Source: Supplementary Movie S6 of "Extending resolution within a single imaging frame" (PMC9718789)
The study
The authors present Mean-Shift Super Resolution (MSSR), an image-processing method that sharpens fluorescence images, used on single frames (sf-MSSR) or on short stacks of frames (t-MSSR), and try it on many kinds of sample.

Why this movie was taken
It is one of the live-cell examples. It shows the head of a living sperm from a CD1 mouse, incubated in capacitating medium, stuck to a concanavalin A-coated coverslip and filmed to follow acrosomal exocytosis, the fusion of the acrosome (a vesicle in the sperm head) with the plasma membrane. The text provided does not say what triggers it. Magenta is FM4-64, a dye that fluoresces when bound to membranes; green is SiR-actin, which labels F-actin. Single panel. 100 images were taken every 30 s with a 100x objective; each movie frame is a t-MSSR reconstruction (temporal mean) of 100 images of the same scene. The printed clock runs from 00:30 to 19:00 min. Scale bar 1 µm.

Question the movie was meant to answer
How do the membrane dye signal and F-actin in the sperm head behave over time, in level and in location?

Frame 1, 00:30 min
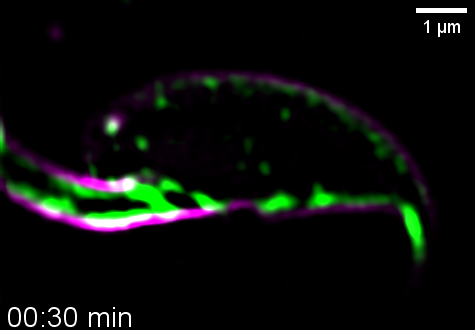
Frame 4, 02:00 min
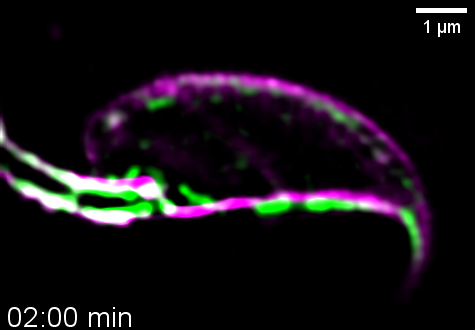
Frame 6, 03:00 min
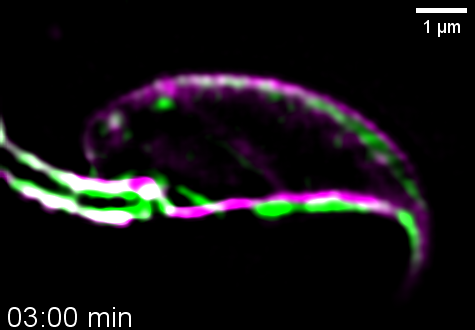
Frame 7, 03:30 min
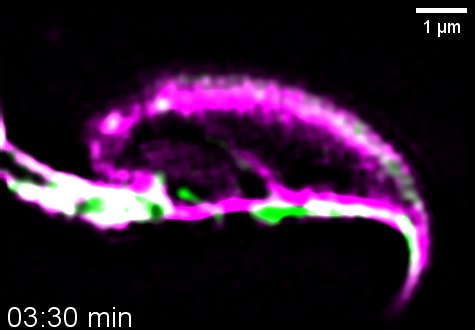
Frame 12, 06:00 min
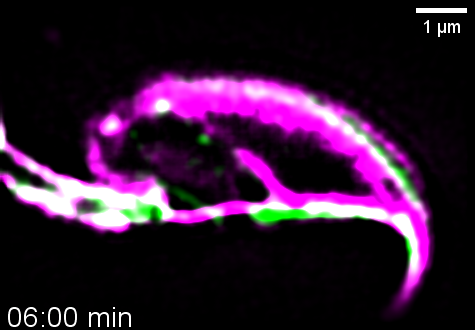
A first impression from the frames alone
The ventral neck membrane line breaks at the contraction step and never rejoins. Seen: at 00:30 and 01:00 FM4-64 runs as one continuous line from the ventral midpiece wall into the ventral edge of the head. Between 01:30 and 02:00 the midpiece wall comes to end blindly in a blunt tip. The ventral head line instead turns up into the dye-rich peg on the dorsal side of the neck. This layout is clear again once the neck dye thins (from about 06:00) and lasts to 19:00, with F-actin in the gap. The actin block bridging the neck breaks up in the same interval. Inference: the neck may rearrange mechanically, with membrane pulled off or folded as the midpiece contracts. The notes describe the actin breakup but not this lasting change in membrane connection. Rival: the head or neck rolled at 01:30 and another section is now in focus.

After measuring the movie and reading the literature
Sperm neck outline dims; break not shown
In one mouse sperm, as the tail base narrows during acrosome release, a quarter-micrometre stretch of the dye line along the neck almost disappears, but the sharpening method would also hide a merely dimmer, intact membrane there, so a real break is not shown.

The neck of a mouse sperm joins the head to the midpiece. After acrosomal exocytosis the midpiece can tighten; this is published with the same dyes and starts mostly near the neck (PMC11560130). The first reader proposed that here the ventral neck membrane breaks during tightening and never rejoins.

The decisive tests could not be run: there are no unprocessed frames, no z-stack, no second sperm and no unreacted control. Everything below concerns one cell.

What is seen: FM4-64 is one saturated line at 00:30 and 01:00. Its weakest point falls from 255 to 80 at 01:30, 38 at 02:00 and 7 at 02:30. The head line then joins a bright dye mass on the dorsal side. Three measurements go against the strong wording. The signal partly returns, to about 50, from 03:30 to 05:00. Faint dye and a spot nearly bridge the 0.25 µm gap at high gain. Actin fills the gap only intermittently. From 06:30 to the end the weakest point is 0-16. Movie S4, the same cell without time averaging, shows the same fall but a few later frames above zero.

The change comes in an abrupt step between frames 2 and 3. The midpiece narrows from about 0.97 to 0.67-0.76 µm and stays narrower where it could be measured, while head height hardly changes at two of three FM positions. This favours contraction over a roll of the whole cell; a tilt of the tail is not excluded.

Does the membrane part? MSSR subtracts a weighted local mean and discards negative values. I re-implemented it from memory and fed it lines traced from the movie. An unbroken, evenly stained line never vanished (6.5-66% of its flank in 20 cases), so processing alone does not explain the gap, contrary to my first view. A line at half brightness, still clear in the blurred raw image, fell to 0-20%, and a truly empty gap fell to 0. Thus some real dimming is needed, but a dim intact membrane and a broken one look alike.

The paper prints this cell in Fig. 9b, S33 and S34 without mentioning the neck. My best account is known midpiece contraction with real local dimming, exaggerated by processing (about 0.65, inferred). A fold or detachment is about 0.18, tilt or focus about 0.15. Cause and mechanism are untested; the authors' deposited data are the place to look.

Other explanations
(a) Real fold or local detachment of ventral neck membrane, about 0.18 (inferred). For: real dimming is needed; coincides with contraction and actin rearrangement; lasts to the end. Against: partial return of signal in frames 7-11 and residual dye; one cell, one plane.
(b) Roll, tail tilt or focus change at 01:30, about 0.15. For: abrupt step with midpiece match shifted 5-6 px and hook actin 5 px; a tilted or off-centre section would also look narrower and dimmer. Against: head height almost unchanged at two of three FM positions examined.
(c) MSSR loss from an evenly stained line, with no real dimming, below 0.05: contradicted by the geometry-based simulation.
(d) Noise or a spliced frame, below 0.02: the layout lasts from frame 4 to 38 and is in S4. Display clipping alone cannot make values near 0.

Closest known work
PMC11560130 (eLife 2024; opened at passages). Same: FM4-64 and SiR-actin on concanavalin A; midpiece diameter falls after exocytosis, including spontaneous; contraction starts preferentially in the proximal midpiece near the neck; plasma membrane approaches F-actin; FM4-64 rises. Left as new: only the local loss of ventral neck signal and the head line's apparent route into the dorsal dye mass, in one cell; the passages read do not mention it (figures of that paper not viewed).
PMC8708559 (opened at passages): cryo-ET of pig sperm exocytosis, head membranes; no neck result in the passages read. Romarowski et al. (reference 31 of the supplement) was not found in open search and was not read.

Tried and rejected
I first held the gap to be mainly a processing artefact, from idealised simulations. The test with the movie's own geometry did not support that for an evenly stained line, so I narrowed the claim to real dimming exaggerated by processing. The first drift script failed and was redone; a check and part of a check failed on a missing file; a check failed and was redone in a check. A per-column maximum was contaminated by the dorsal dye in late frames and replaced by the path measure. Hook-tip thresholds and the bright-spot centroid were unreliable. Literature searches for neck membrane changes found nothing direct.

